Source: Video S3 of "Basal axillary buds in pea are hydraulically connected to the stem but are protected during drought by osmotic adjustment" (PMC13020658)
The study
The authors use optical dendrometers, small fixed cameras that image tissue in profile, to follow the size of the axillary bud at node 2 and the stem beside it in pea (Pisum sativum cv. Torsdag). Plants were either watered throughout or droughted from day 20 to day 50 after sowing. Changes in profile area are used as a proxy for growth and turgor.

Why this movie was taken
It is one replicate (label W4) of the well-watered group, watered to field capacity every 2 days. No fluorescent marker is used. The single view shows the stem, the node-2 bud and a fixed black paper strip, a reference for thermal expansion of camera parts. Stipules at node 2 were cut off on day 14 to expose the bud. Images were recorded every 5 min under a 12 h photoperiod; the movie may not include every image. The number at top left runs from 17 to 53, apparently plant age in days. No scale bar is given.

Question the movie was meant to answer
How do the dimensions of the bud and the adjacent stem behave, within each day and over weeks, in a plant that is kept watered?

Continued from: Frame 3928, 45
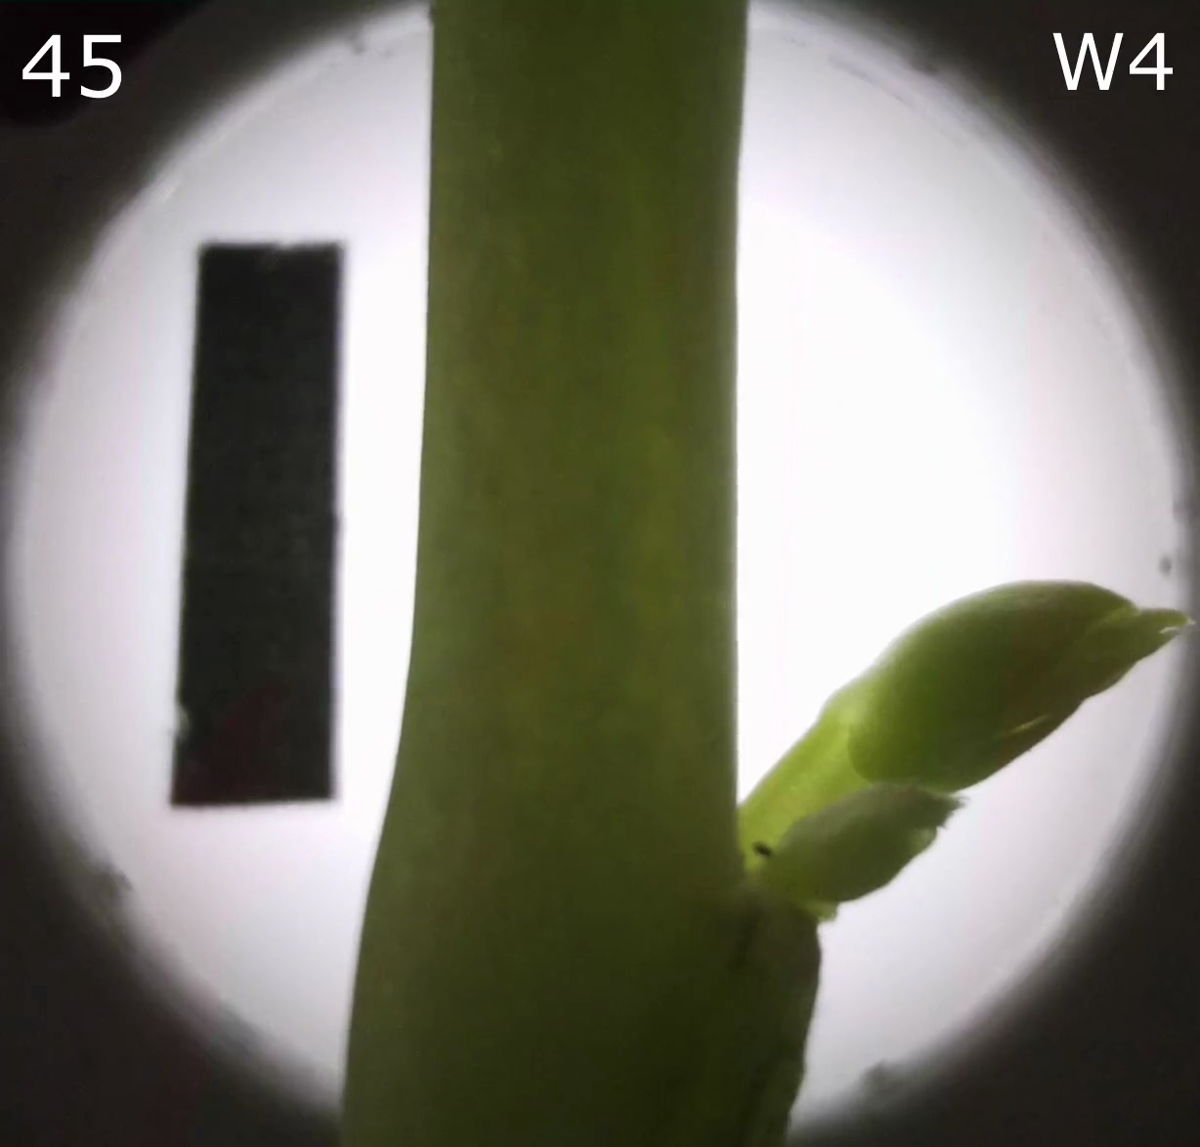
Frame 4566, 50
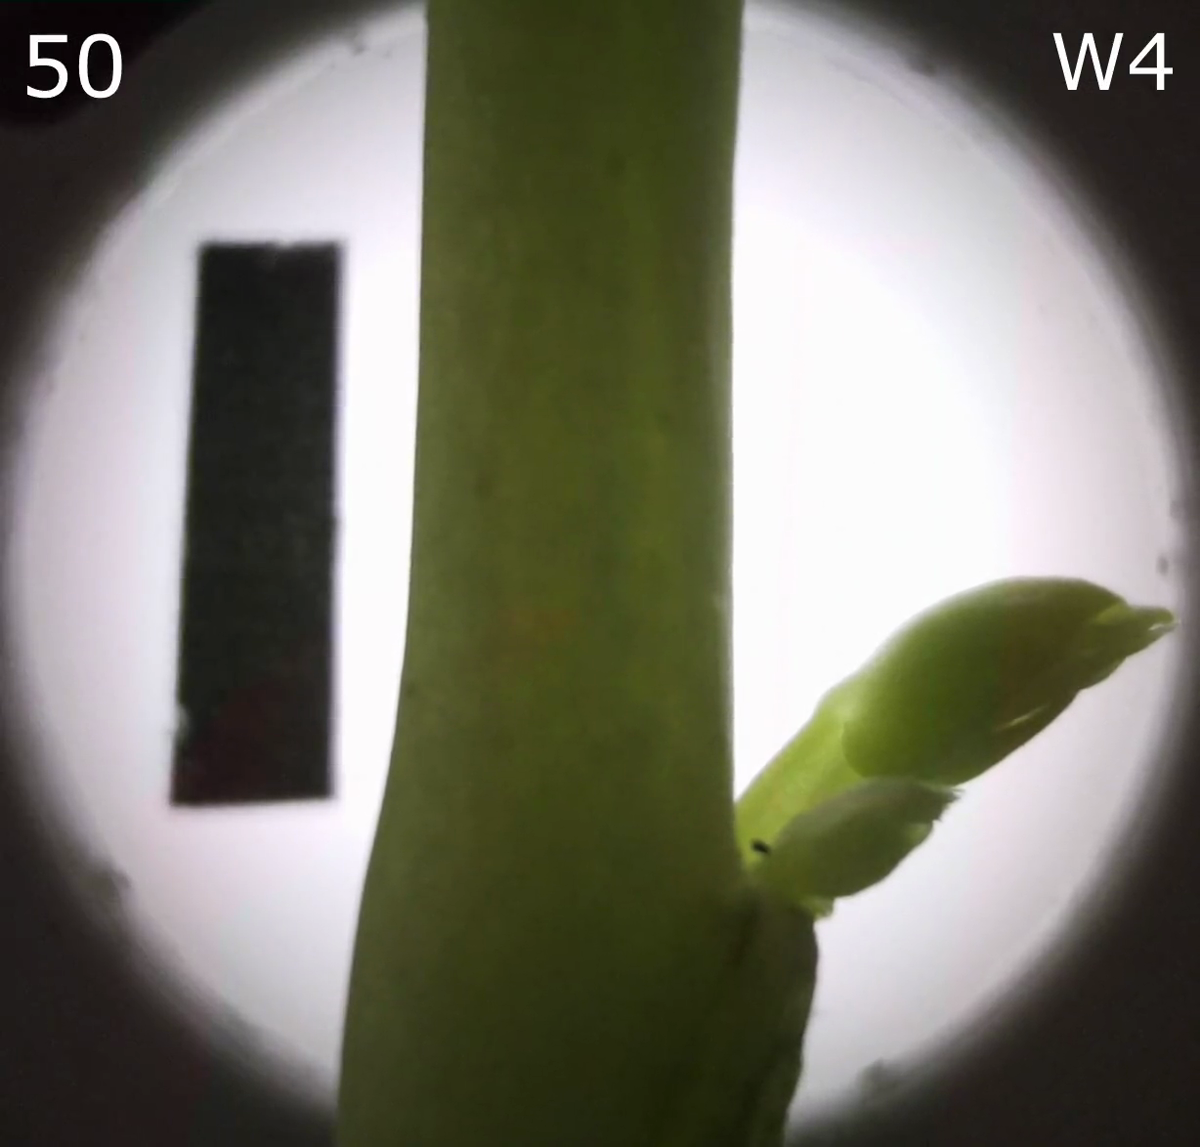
The node has almost stopped growing, but its daily water loss is now larger, and on some days clearly stressful. On day 47 the stem narrows by about 1.6% and the bud's profile by about 5% between night and mid-afternoon, the bud's tip sagging and drawing in; all of this is recovered by midnight. Day 49 repeats it more mildly, at about 1.2% and 3–4%, while the days between show roughly half as much. Shrinkage in step, fastest in the light and reversed in the evening, fits transpiration outrunning water supply, so bud and stem draw on the same supply. The alternation probably follows the two-day watering cycle, with soil driest just before each watering, although watering is not shown.

At night the plant is fully refilled: the stem's night width even gains about half a percent from day 45 to 50, and the bud's stalk and swollen body and the small organ beneath keep their size. Local restraint or reduced competence to grow is therefore still likely, though brief afternoon deficits could add to it.

The exposed leaf tip also draws back lastingly by about 2% of bud length, probably by curling or drying at its margins. The underside slit persists and becomes a little clearer; with no gain in bulk, this still fits margin movement better than outgrowth. No morning beads form on days 46 to 49.

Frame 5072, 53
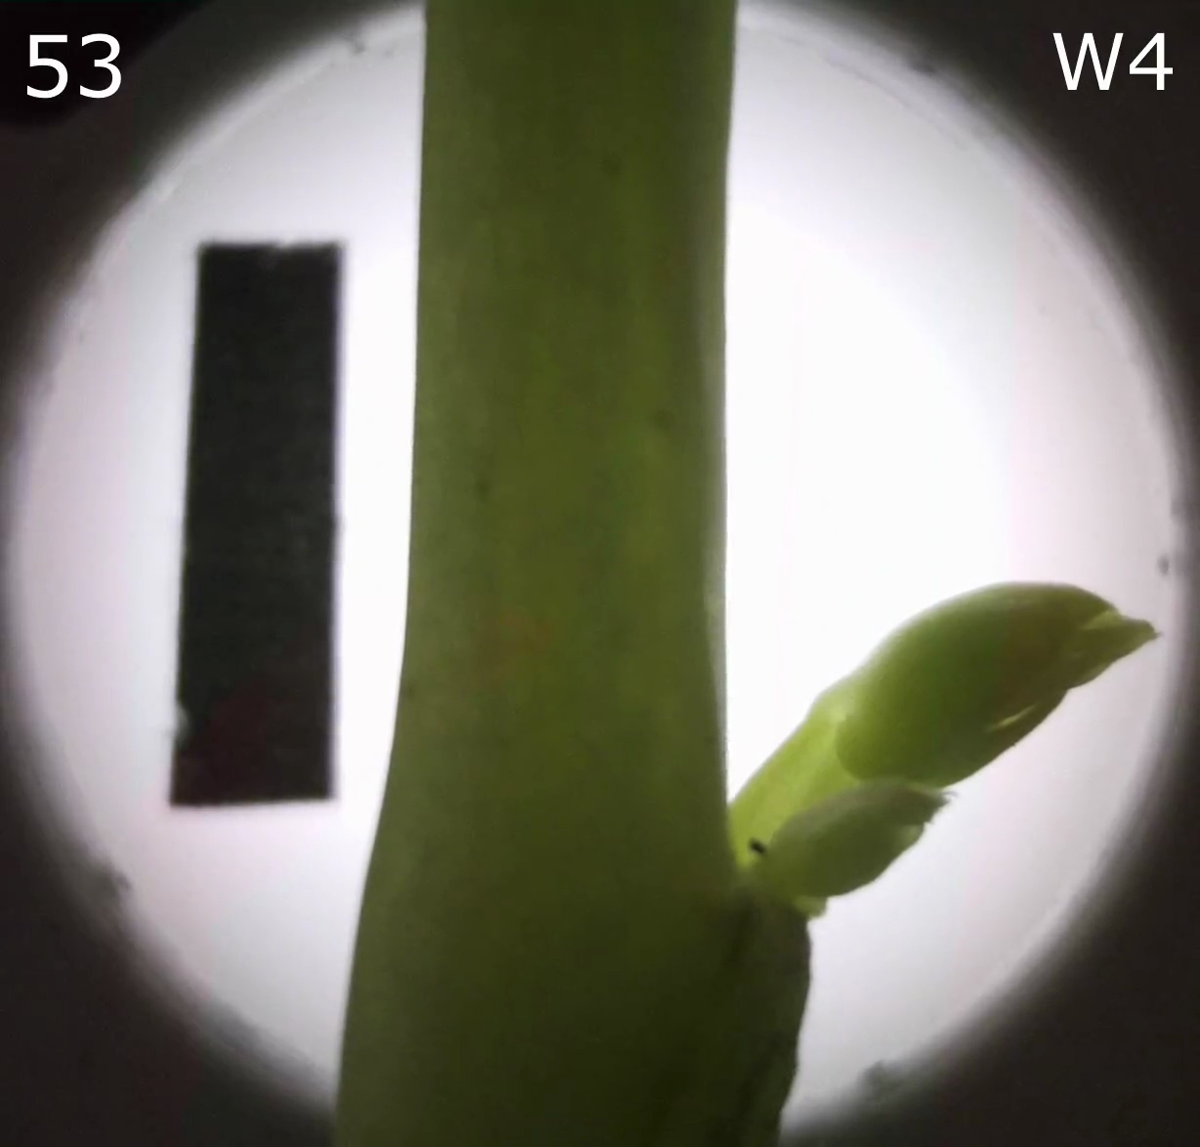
The node ends the movie without outgrowth and with a small loss of size on top of its daily cycle. From day 50 to 53 the bud's night-time profile shrinks by about 3%, mostly at the exposed leaf tip, which dips and loses its forked outline; margins drying or folding together would explain this best. The stem's night width falls by a little under 1%. On day 53 an afternoon deficit adds to this: the stem narrows by a further 1.6% and the bud by about 4%, and both have only partly recovered when the movie closes. Part of the final loss is therefore reversible water loss, not lasting shrinkage.

The stem's beads return on the mornings of days 50 and 51, and faintly on day 52, and clear within hours without scars, again favouring surface water and leaving the bud smooth.

Across the weeks, this watered bud grew in bursts and then stopped without becoming a branch, while the stem thickened more steadily before levelling off. Since both refilled nearly every night, water supply alone did not sustain bud growth; hormonal or sugar restraint is probable but not shown, and the stronger afternoon deficits came only after growth had stopped.

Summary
The node-2 bud is a small closed shoot that shares the stem's xylem supply. It enlarges only when turgor stretches yielding walls, and other work in pea shows that auxin, strigolactone and sugar competition restrain it [PMC10231355]. Here it grew in bursts. It lengthened by about two-thirds between the afternoon of day 17 and day 19, paused, gained about 9% in ten hours on day 24, then grew again around days 27–30 and 32 to about twice its starting length by day 34, thickening as well. After that it was nearly arrested, and it shortened by a few percent at the tip by day 53. It never opened into a branch.

The stem thickened more steadily, by roughly 40% overall, fastest around days 28–34, and levelled off after about day 43. A small organ below the bud also grew until about day 43. Over this slow growth ran a daily water cycle: the stem narrowed in the light and refilled in the dark. Daily losses were recovered nearly every night, so water deficit is an unlikely cause of the arrest; local restraint is probable but was not shown.

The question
Over weeks the answer is clear for this plant: under regular watering the bud grows early and in bursts and then stops, while the stem thickens more gradually and for longer. Bud length around days 32–40 is less certain because the tip reached the edge of view.

Within each day the movie also answers. On almost every day the stem shrinks by about 0.3–0.8% in the light and regains this by night, when most of its growth occurs. The reference strip widens slightly by day, so it cannot cause the narrowing. When not growing, the bud follows, with about 2% less profile at midday on days 20–23 and again from day 44, but hardly any on days 35–42. Days 47, 49 and 53 show deeper dips, about 1.2–1.6% in the stem and 4–5% in the bud; the first two were fully recovered by night. Soil drying between waterings is the likely cause. It is one plant, and bursts or beads can hide the small rhythm.

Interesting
1. The growth bursts of days 24, 29 and 32 began around midday, while the stem was near its daily minimum, so they are not simply refilling in step with the stem. I am fairly sure of the timing but not of the trigger, which could be a release signal, sugar or a watering. Logging watering times and measuring bud sugar and BRC1 expression through a burst would test it.

2. On day 45 bud and stem refilled within about two hours in mid-light, together with a slight shift of the shoot. This is probably the response to watering, showing how tightly the bud is coupled to the stem. I am moderately sure; imaging every minute across a timed watering would test it and reveal any lag.

3. A small organ beneath the bud grew to well over twice its visible length between days 17 and 45, partly while the main bud was static. It is probably an accessory bud, so two neighbouring buds may be released separately. I am moderately sure, since node turning may add to its profile. Sectioning for a meristem and a bud-dormancy marker would test it.

4. Fine beads coated the stem, but not the bud, on nearly every morning from day 34 to 44 and again on days 50–52, and cleared within hours. Their timing, soon after lights-on, makes condensation likely; exuded sap is possible. They inflate apparent stem width by 1–2%. Humidity and stem-temperature logging, with chemical analysis of the droplets, would separate these.

